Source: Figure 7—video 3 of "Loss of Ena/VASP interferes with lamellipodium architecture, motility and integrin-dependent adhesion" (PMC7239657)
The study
The authors use CRISPR/Cas9 to remove the three Ena/VASP family members (Evl, VASP and Mena), singly or together, from mouse melanoma cells and fibroblasts, put single members back, and test what they do in protrusion, migration and adhesion.

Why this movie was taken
It is part of a comparison of how two family members exchange at sites where they accumulate. B16-F1 mouse melanoma cells lacking Evl, VASP and Mena (EVM-KO), migrating on laminin, express EGFP-VASP (left) or EGFP-Evl (right). Bright signal is the EGFP-tagged protein; the region of interest is the lamellipodium tip. Part of it is bleached with a 405 nm laser (FRAP); according to the caption, white rectangles mark the bleached regions. Widefield epifluorescence, 100x objective; the methods state 2 s per frame. The printed clock (read as min:s, bleach at 0) runs from -00:06 to 00:20. Scale bar 3 µm.

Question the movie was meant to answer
After bleaching, does the EGFP signal at the lamellipodium tip return, how quickly, and how do VASP and Evl compare?

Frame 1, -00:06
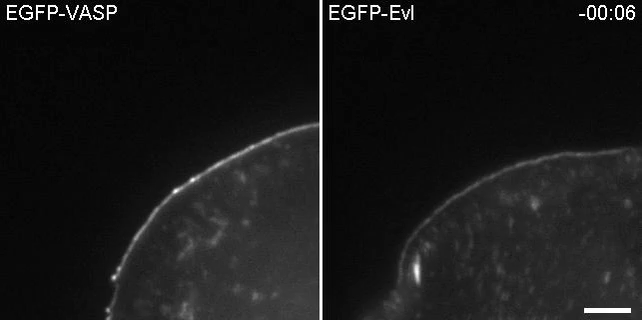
The lamellipodium of a B16-F1 cell is a thin sheet of branched actin that pushes the membrane forward as filaments elongate at its tip. In other work, Ena/VASP proteins are tetramers that bind actin and act as processive polymerases at barbed ends, while their EVH1 domains dock on tip proteins such as lamellipodin and on adhesion proteins such as zyxin. These cells lack all three endogenous members, so any Ena/VASP tetramers can form only from the tagged VASP or Evl supplied to each cell. Bleaching destroys the fluorescence, not the protein, so recovery will report unbleached molecules arriving from the cytoplasm or along the edge as bleached ones leave.

Six seconds before the bleach, both proteins are concentrated in a narrow, continuous line along the curved front, so each localizes to the tip without its relatives. VASP also gathers in a few bright foci on that line, probably at the tips of microspikes or small filament clusters, whereas Evl is more evenly spread. Behind the tip, a diffuse signal suggests a cytoplasmic pool, and fainter patches may be nascent adhesions or vesicles. The intense elongated Evl streak near the cell's flank is probably a focal adhesion. Brightness differences between the cells may simply reflect expression level.

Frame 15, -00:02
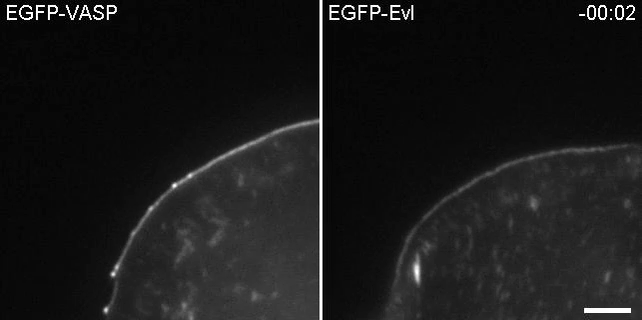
Both lamellipodia are still protruding, and VASP and Evl ride forward with the membrane at the growing filament ends. Over these four seconds the fronts advance by roughly 0.25–0.3 µm, about 4 µm/min, while the tip line stays narrow and continuous. Each protein must therefore keep its place at the moving tip, by tracking elongating barbed ends, by staying docked to membrane-linked partners, or by continual rebinding. The steady line cannot distinguish these, which is why the bleach is needed.

The paired VASP foci near the front advance with the edge and nearly keep their spacing (1.3 to 1.2 µm), and another becomes distinct farther toward the flank. VASP is probably clustering there on converging filaments, although a slight focus change could also sharpen it. A second, tighter pair nearer the flank is closing, from about 0.65 to 0.5 µm, so these clusters can slide along the edge as well as ride with it. In other work, microspikes surf along the membrane in this way (PMC10047565). Evl's bright streak stays in place as the edge moves outward, supporting its identity as a substrate-anchored adhesion. Beyond it, a diffuse swelling on the flank shrinks, probably raised membrane settling into the sheet. No bleaching has occurred yet, so this is the baseline.

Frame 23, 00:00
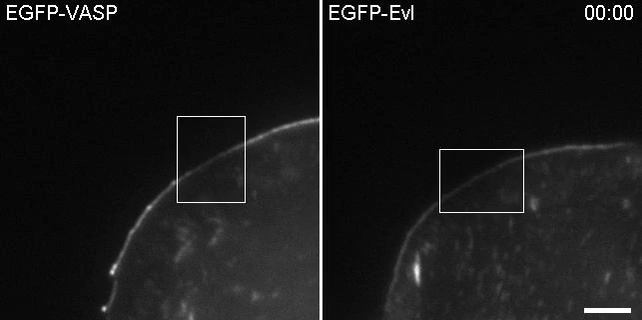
The laser has now bleached a stretch of each lamellipodium tip, about 5 µm of VASP's edge and 6 µm of Evl's, dividing the proteins into dark molecules at the edge and fluorescent ones elsewhere. The tip line fades sharply inside both rectangles yet stays bright along neighbouring edge. Of the paired VASP foci at the front, the one inside the region is lost from view and the one at its border dims by about half, as do the patches just behind the tip. This is photochemical loss, not departure from the edge: the bleached proteins are presumably still bound, and both fronts keep their smooth outline and keep advancing, so the actin network shows no obvious damage. Outside the region, VASP's tight flank pair keeps closing, to about 0.4 µm, and its foci now touch.

About a quarter of VASP's signal and nearly 40% of Evl's remains in the bleached stretches. It could be incomplete bleaching or molecules that exchanged before this image; one time point cannot separate these. The graded return of VASP signal toward the region's borders is equally ambiguous, between the laser's profile and lateral movement. This residual level is the starting point for recovery, and it differs between the two cells.

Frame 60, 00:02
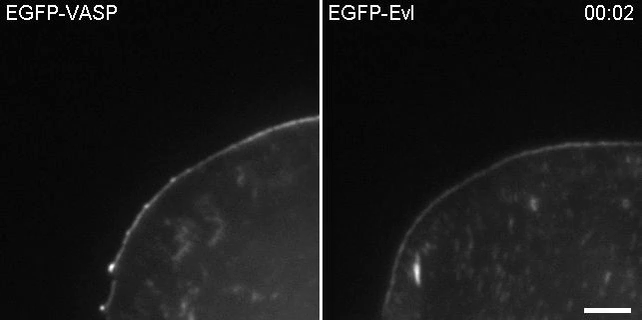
Within two seconds, fluorescent molecules are already repopulating both bleached tips, so VASP and Evl are exchanging on a timescale of seconds rather than staying locked to the advancing edge. VASP rises to about 40% of its pre-bleach level and Evl, which started higher, to about 55%. The middle of each stretch gains about as much as its ends, which suits supply from the cytoplasm through binding along the stretch. Lateral movement probably contributes near the borders, and reversible EGFP dimming, which acts within seconds (PMC4169462), could add some fast recovery.

VASP's border focus stays near half its former brightness, while its bleached partner is faintly detectable again just inside the region, at the earlier spacing of about 1.2 µm. The underlying filament cluster or scaffold probably persisted while its VASP molecules turned over, although the partner barely stands out from the line. A patch behind the tip also regains signal, suggesting that VASP exchanges there too. Nearer the flank, VASP's tight pair has run together into one elongated, brighter-peaked focus, as if two filament clusters were joining. Both fronts advance by about 0.15 µm, so the bleach has not stopped protrusion. Ranking the two proteins' speeds requires many cells.

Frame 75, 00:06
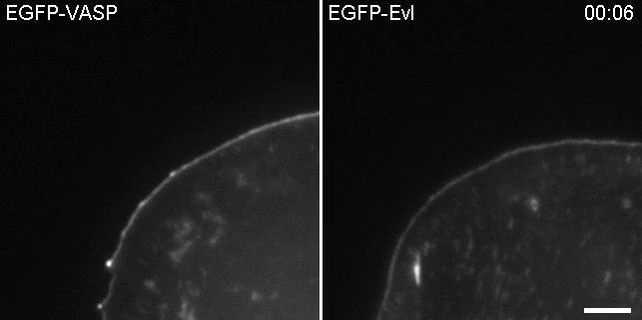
Exchange continues while both lamellipodia push forward: unbleached VASP and Evl keep replacing bleached molecules, but by six seconds neither stretch is fully restored. VASP has reached about 55% of its pre-bleach level and Evl about 73%. The gap has filled along its whole length rather than creeping inward from the borders, which strengthens the case for binding from the cytoplasm, though lateral movement may still contribute. Evl's higher level partly reflects its shallower bleach, so it need not be faster, and some dimming of the flanks could also narrow the contrast.

Both fronts gain roughly 0.3 µm in four seconds, close to the pre-bleach rate, so the tip complex turns over without interrupting protrusion. VASP's border focus is drifting along the edge: it closes on its faint bleached partner, from about 1.2 to 0.9 µm, and leaves its flank-side neighbour, from about 2.4 to 2.8 µm. Nearer the flank, the joining foci are now a single compact, bright one. They have probably merged as their bundles met, though two clusters closer than the microscope resolves would look the same.

A new VASP patch appears about 2 µm behind the flank's edge. Its place within the sheet suits a nascent adhesion, but an actin or membrane structure is possible. Evl's streak stays put, again behaving like an anchored adhesion.

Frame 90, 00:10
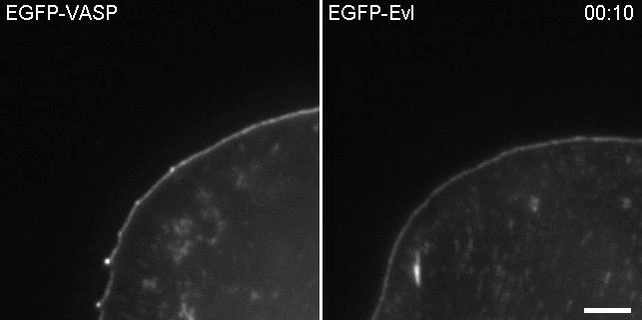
By ten seconds, exchange has slowed as both proteins approach steady state at the tip. VASP's bleached stretch has reached only about 63% of its earlier level and Evl's about 80%. Evl can hardly be told from neighbouring edge. VASP still looks weaker than the unbleached edge toward the front, although before the bleach it was slightly brighter there. Many bleached molecules have therefore been replaced, but VASP may have a slower or immobile fraction. The different levels in two cells do not rank their speeds.

VASP's front advances another 0.25 µm, while Evl's slows to about half that, so Evl's turnover continues as protrusion varies. VASP's border focus brightens and sits about 0.8 µm from its recovering partner, which is becoming distinct. It is now about 3 µm from its flank-side neighbour, with the edge fairly straight between them and bent at each. This continued drift fits filament clusters moving sideways along the tip as their VASP turns over.

Behind the tip, VASP's larger patches hold their general positions but break up and reshape within seconds, and the new flank patch nearly doubles in brightness without following the edge. Staying put suits adhesions, but the rapid reshaping weakens that reading; dynamic actin or membrane structures are possible. Evl's streak remains fixed, as an adhesion should.

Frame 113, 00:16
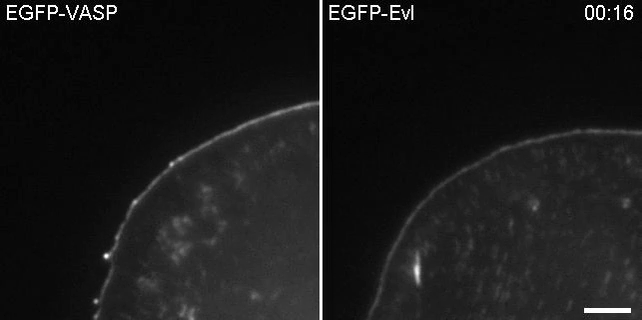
VASP and Evl now appear to be at a turnover plateau: over these six seconds, neither bleached stretch makes a lasting gain. Molecules presumably keep exchanging, but arrivals of fluorescent protein now roughly balance departures. Evl's stretch is close to its similarly dimmed neighbouring edge, so little Evl appears immobile. VASP levels off at about two-thirds of its pre-bleach signal. Part of VASP may exchange more slowly, but dimming of the cell's pool or a local fall in VASP could leave the same deficit.

Both lamellipodia keep protruding, by about 0.3 µm on average and up to 0.45 µm along Evl's fastest edge, so their tip proteins turn over while the filaments beneath keep elongating. VASP's border focus and its partner, now clearly visible again, close to about 0.7 µm, while the border focus and its flank-side neighbour separate to about 3.4 µm. Outward fanning of the curved front may explain part of that separation, but not the convergence.

Behind the tip, VASP's largest patches keep their places as the edge moves away, with only modest internal reshaping. That makes adhesion-associated structures plausible again. The flank patch stops brightening about 12 s after the bleach and begins to fade, so it is short-lived. Evl's streak and its two nearby spots also stay fixed, consistent with substrate anchorage.

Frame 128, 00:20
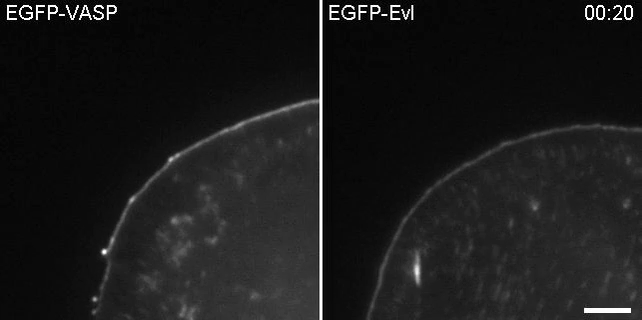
VASP and Evl end the recording still turning over at an apparent plateau, with little net gain in these four seconds. VASP's formerly bleached stretch ends at about two-thirds of its pre-bleach level and remains weaker than the unbleached edge toward the front; Evl's ends near 80%, much like its own flanks, which have also dimmed. Most of the return came within about 6–10 s, but one cell each does not rank the two proteins. Both fronts advance by roughly 0.25 µm, so protrusion continues with no visible effect of the bleach.

VASP's border focus and its once-bleached partner are now only about 0.5 µm apart. Nearer the flank, a faint VASP focus closes on the brightest one, from about 1.4 to 0.9 µm. Outward fanning would spread neighbours apart, so these convergences support sideways drift of filament clusters along the edge. In other work, drifting bundles collide and fuse (PMC7296148); both pairs are still separate here. The brightest focus sits slightly ahead of the surrounding edge, probably because a small bundle is pushing out the membrane. VASP's new patch behind the flank keeps fading. Evl's tip remains comparatively even, and its streak stays anchored.

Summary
The lamellipodium advances as actin filaments elongate at its tip. In other work, Ena/VASP tetramers promote this growth at barbed ends and bind membrane-linked partners. At -00:06, VASP and Evl each lined the tip in cells lacking all three endogenous family members. VASP also formed foci, while Evl was more even. The laser darkened about 5 µm of VASP's tip and 6 µm of Evl's at 00:00. Fluorescent protein was already returning at 00:02 and rose little after about 00:10–00:12. Evl came close to its neighbouring edge; VASP levelled off at about two-thirds of its pre-bleach signal. Recovery along the whole stretch favours cytoplasmic supply, with some lateral movement possible. Both fronts advanced about 1.5–1.6 µm over 26 s, so the tip proteins were replaced during protrusion.

VASP foci also drifted along the edge. One close pair near the flank became a single bright focus by about 00:04. The pair at the bleach border converged from 1.3 to 0.5 µm, and its bleached member regained VASP in place, so the cluster beneath probably outlasted its VASP molecules.

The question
The movie answers this partly. It shows clearly that both signals return. VASP goes from about 25% of its pre-bleach level at 00:00 to 41% at 00:02, 55% at 00:06 and about 65–68% from 00:12. Evl goes from 38% to 56%, 73% and then about 75–80%, while its flanks dim by a similar amount. Fitted half-times are about 3–3.5 s for VASP and 2–2.5 s for Evl, but their uncertainties overlap once flank dimming is allowed for. VASP's deficit is still about a fifth to a quarter after comparison with unbleached edge. It may be a slower fraction, a depleted pool or a local fall in VASP.

It does not rank VASP and Evl. There is one cell each, expression, bleach depth and bleached length differ, recovery spans only a few 2 s frames, and these values come from a display movie. Half-times need normalised curves that follow the moving edge, from many cells.

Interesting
1. VASP foci slide along the edge and meet. The flank pair closed from 0.65 µm to one focus in about 10 s, and two other pairs were converging at the end. In other work, microspikes surf along the membrane (PMC10047565) and drifting bundles fuse (PMC7296148). I am sure of the convergence, but not that the bundles themselves fused. Imaging VASP with labelled actin and fascin would test it.

2. VASP clusters at the tip, whereas Evl stays even. VASP may concentrate more readily on converging filaments, but expression or cell differences could explain this, so confidence is low. Expression-matched cells and domain swaps, with foci counted per edge length, would help.

3. VASP patches behind the tip hold their positions while reshaping within seconds, unlike Evl's compact, fixed streak. One arose about 2 µm behind the edge after the bleach, peaked near 00:12 and was fading by 00:20. They could be remodelling adhesions or actin or membrane structures. The behaviour is clear in these two cells, but patch identity is uncertain. Co-imaging paxillin, zyxin, actin and a membrane marker, ideally by TIRF, would distinguish these.

